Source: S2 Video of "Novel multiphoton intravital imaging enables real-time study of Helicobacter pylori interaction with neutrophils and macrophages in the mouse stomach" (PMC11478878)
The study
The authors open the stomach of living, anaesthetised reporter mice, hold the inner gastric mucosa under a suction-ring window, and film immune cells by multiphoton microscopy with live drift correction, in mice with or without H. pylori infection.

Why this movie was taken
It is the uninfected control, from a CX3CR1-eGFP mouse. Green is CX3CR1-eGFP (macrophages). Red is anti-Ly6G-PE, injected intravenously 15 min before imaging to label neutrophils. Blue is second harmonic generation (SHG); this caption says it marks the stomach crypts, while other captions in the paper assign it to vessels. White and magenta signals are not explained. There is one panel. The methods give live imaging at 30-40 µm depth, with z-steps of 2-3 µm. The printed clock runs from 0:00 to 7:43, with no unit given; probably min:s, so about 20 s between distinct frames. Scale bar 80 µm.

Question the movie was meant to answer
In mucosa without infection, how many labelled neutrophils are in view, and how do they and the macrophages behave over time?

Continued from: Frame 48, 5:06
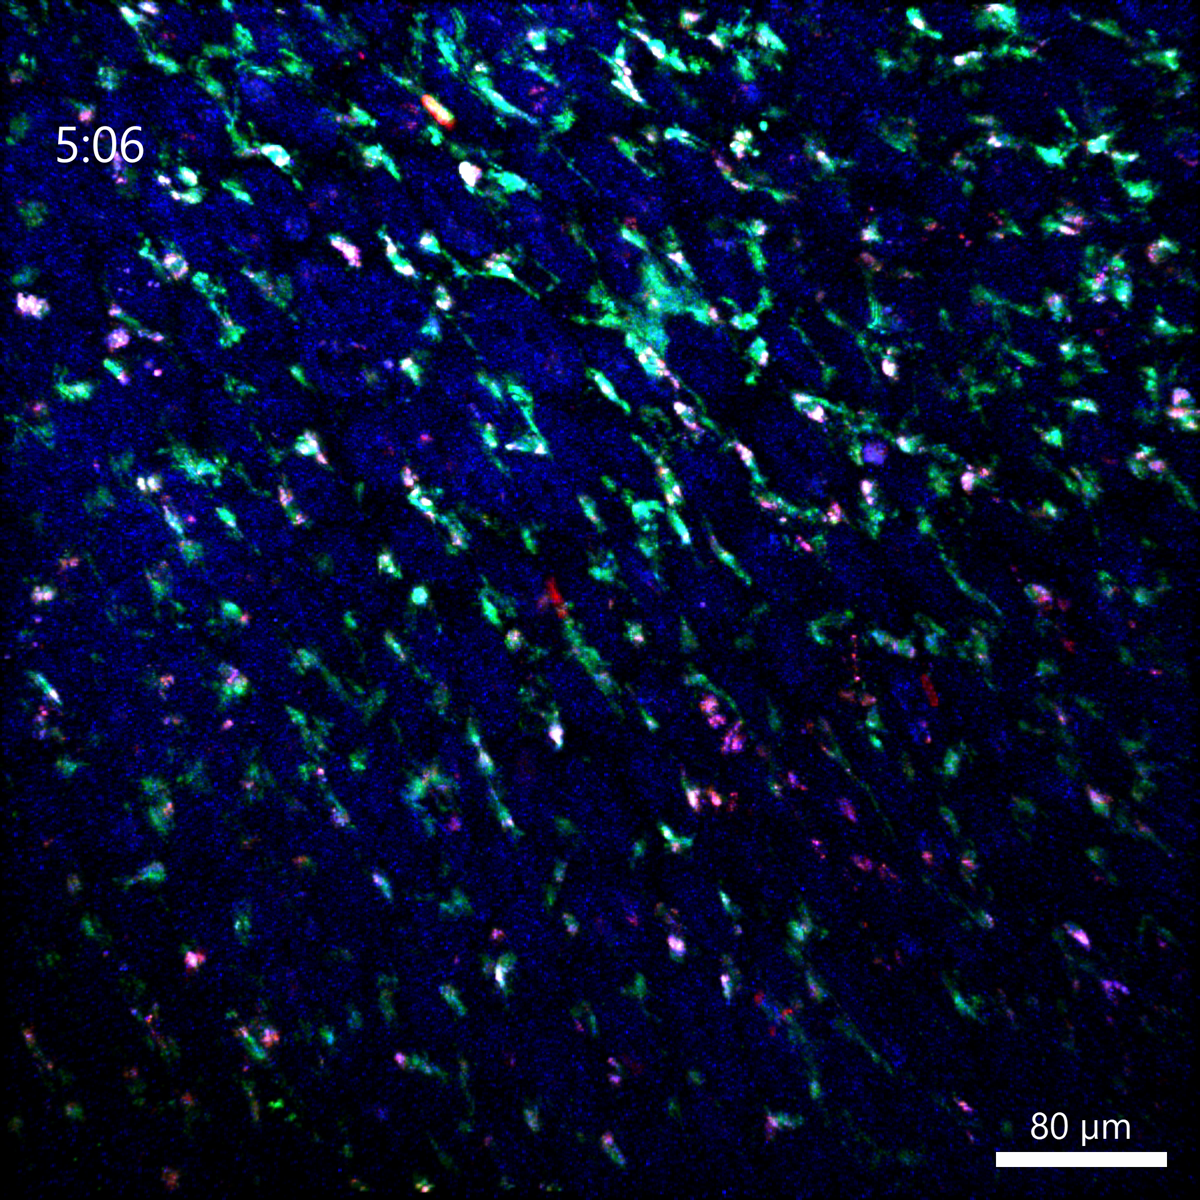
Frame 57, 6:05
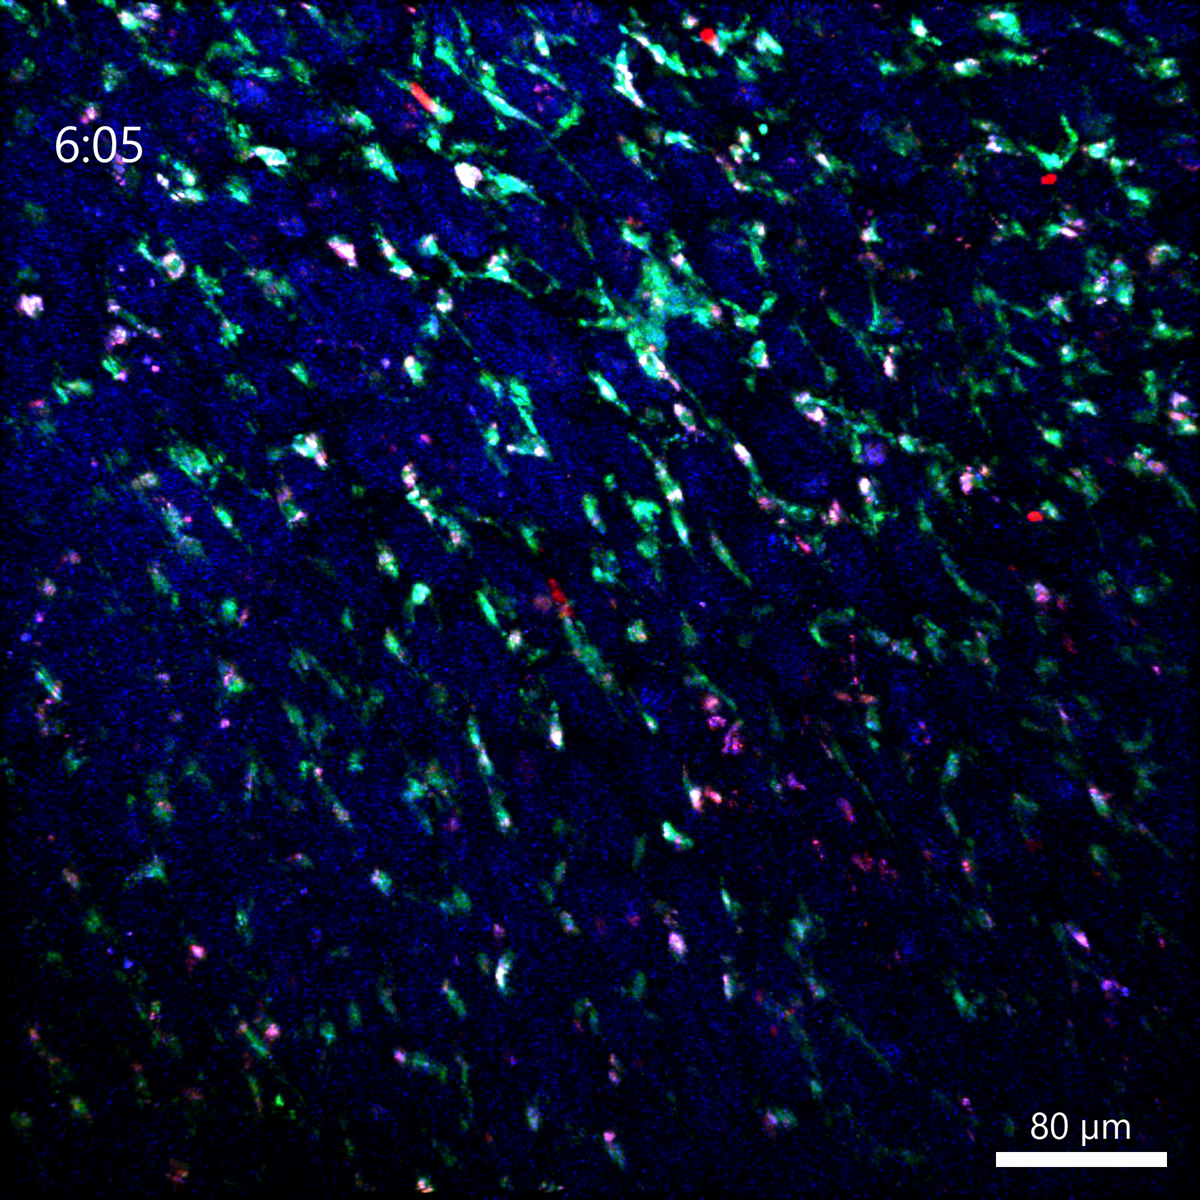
Neutrophils keep being delivered to this uninfected mucosa and replaced, with no sign of lasting recruitment. Ly6G-labelled cells stay at about three, rise to about six, including a close pair at the upper right, then settle at about five. The pair and the other new arrivals are gone by the next distinct time point, when three compact cells appear elsewhere. Two of these lie against macrophages, but a single sighting shows proximity, not interaction.

The Ly6G signal near the upper macrophages creeps about 7 µm along them over roughly 40 s, if the clock is min:s, and emerges at their lower end. CX3CR1-eGFP there does not brighten while the neutrophil lies over it. This favours my earlier suggestion of simple overlap and argues against engulfment. Ly6G signal is then found at the upper end, roughly 17 µm back against the direction of the creep. A reversal that large in about 20 s is unlikely for one crawling cell, so a second neutrophil has probably replaced the first in the same narrow path.

The central neutrophil remains lodged, its outline changing slightly. Macrophages hold their network without converging, even beside neutrophils.

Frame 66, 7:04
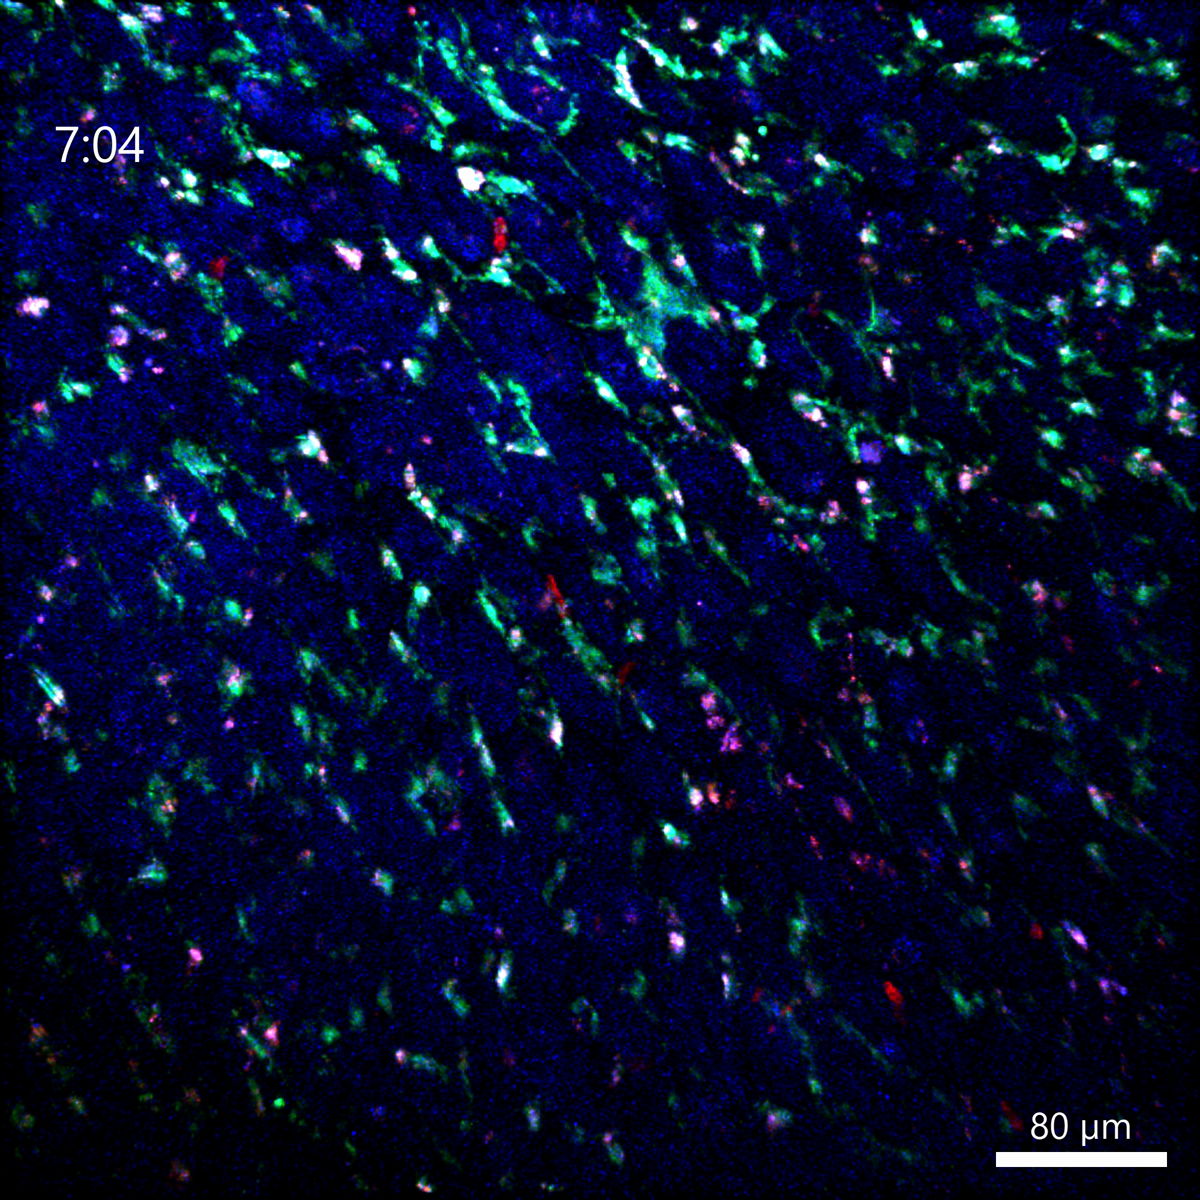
Neutrophils still pass through this uninfected mucosa, and several seem to use one narrow path past the upper macrophages. At the next distinct time point two separate Ly6G signals lie along it, about 24 µm apart: one still over the upper macrophages, the other beside the bright, stationary cell below them. Both are then gone, and one neutrophil sits about 40 µm beyond the bright cell, where it holds its position across two distinct time points. With two cells present together, this is more simply read as neutrophils following each other through the same capillary than as one cell advancing in stops and starts. A jump of 40 µm in about 20 s would in any case suit blood flow better than crawling. The upper macrophages stay in place and keep no Ly6G signal, further weakening any reading of engulfment.

The three compact neutrophils disappear, including the two beside macrophages, so that proximity was brief. Later arrivals are scattered and mostly replaced; about four clear and several faint cells remain, without clustering. The central neutrophil stays lodged but looks thin, and the macrophages neither migrate nor converge.

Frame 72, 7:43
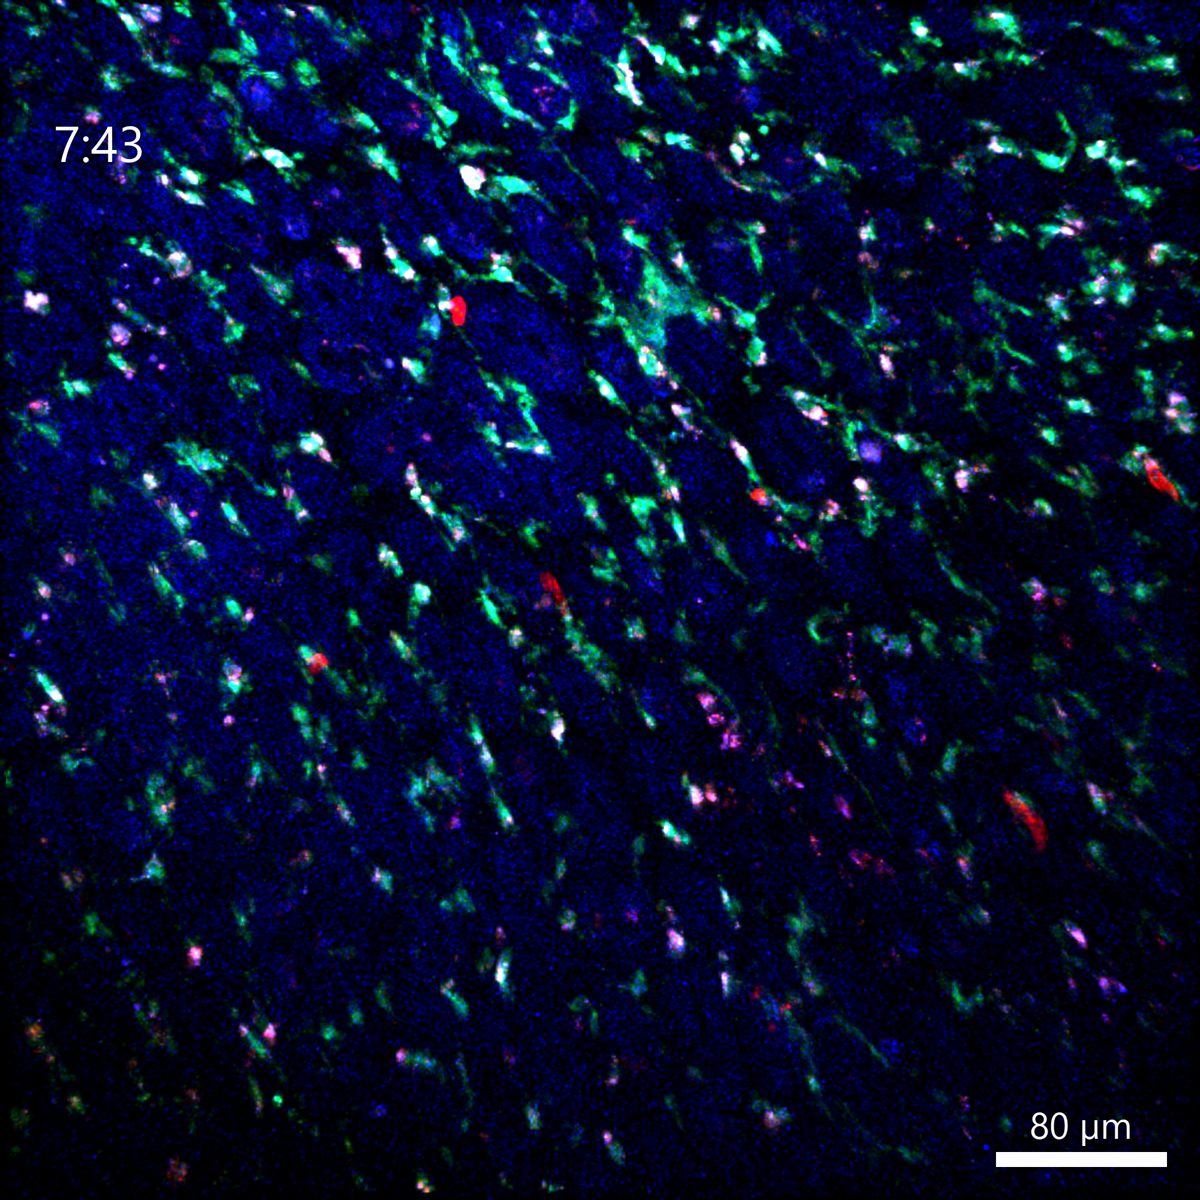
The uninfected mucosa ends as it began, crossed by neutrophils that rarely stay and lined by macrophages that do not gather around them. The Ly6G-labelled cell that had halted beyond the bright stationary cell is gone by the next distinct time point, so that halt was brief. About five clear cells are then visible. One lies over the upper macrophages, at the spot that held Ly6G signal until about 6:25, which supports a fixed vessel route there. All but the central cell are replaced about 20 s later by new ones at scattered sites. One newcomer is stretched to roughly 30 µm, as expected of a cell deformed or moving in a capillary. Several others adjoin or overlap macrophages, but each is seen there only once.

Only the central neutrophil lasts the whole movie, and it looks broader again. Its earlier thinning was therefore probably a change of shape or focus rather than departure. Labelled cells now number about six, within the earlier range of two to eight. Together this suggests circulating neutrophils passing through capillaries without sustained recruitment, though no vessel marker confirms that they are inside vessels.

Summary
In this uninfected gastric mucosa, resident CX3CR1-eGFP cells, mainly macrophages, form a fixed network between the glands while blood-borne neutrophils probably pass among them. Ly6G-labelled cells start at about four (0:00) and vary between two and eight, peaking at about 4:27. Of roughly 70 appearances besides the central cell, about 65 occupy their site at only one distinct time point, and bursts of arrivals leave no lasting cluster. Elongated cells and streaks of about 30 µm suggest deformation or movement in narrow capillaries. Some cells linger. The upper-left neutrophil creeps about 13 µm to a macrophage by 2:04, while processes of that macrophage come to flank it, and is gone by 2:23. Signal beyond a macrophage string lasts from 1:25 to about 4:27, with one gap. From about 5:06 to 7:23, several neutrophils appear to use one path past the upper macrophages, two of them at once at about 6:25. Only the central neutrophil is present throughout. At 7:43 six cells are visible, mostly at new sites. Macrophages never visibly migrate or converge, consistent with tissue that lacks a strong recruitment signal.

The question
Partly answered. Few neutrophils are in view: about four at 0:00, five at 2:04, six at 4:01, five at 6:05 and six at 7:43, within an overall range of two to eight. These frames share only the central neutrophil as a clearly stationary cell; the others turn over, and none accumulate. Macrophages hold their positions: about 200 bright CX3CR1-eGFP sites shift by a median of under 3 µm over the movie, including residual tissue distortion. Their processes are less certain. The one beside the upper-left neutrophil curls up along it and shortens, or leaves the plane, soon after it goes, but the same process also changes shape later with no neutrophil there. The 20 s interval prevents linking most neutrophils into tracks or measuring speed, and without a vessel marker their intravascular position is inferred. This control alone cannot show an infection effect.

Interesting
1. The central neutrophil remains at the tip of an elongated CX3CR1-eGFP cell from 0:00 to 7:43. Its persistence is clear; its cause is not. It could be adherent, physically trapped or held beside a perivascular macrophage. A vessel dye, faster z-stacks and integrin blockade would separate these.

2. Neutrophils reuse places. Ten pairs of visits separated by an absence fall within 8 µm of each other, against about two when positions are shuffled locally, so chance is unlikely. The path past the upper macrophages is used at 0:26, 1:25, 4:01 and repeatedly from 5:06 to 7:23. Preferred capillary routes or narrow points are the likely cause. In mouse intestine, sessile CX3CR1+ macrophages closely surround the mucosal vessels (PMC7067862), so many neutrophil-macrophage encounters here may simply mark shared vessels. Mapping sightings onto dextran-filled vessels would test this.

3. Many macrophages contain or adjoin persistent spots bright in several channels, and some spots have little eGFP. Lysosomal debris or lipofuscin could indicate clearance of dying cells; confidence is low, as bleed-through is possible. Unstained controls, spectral imaging and LAMP1 staining with epithelial markers would help.

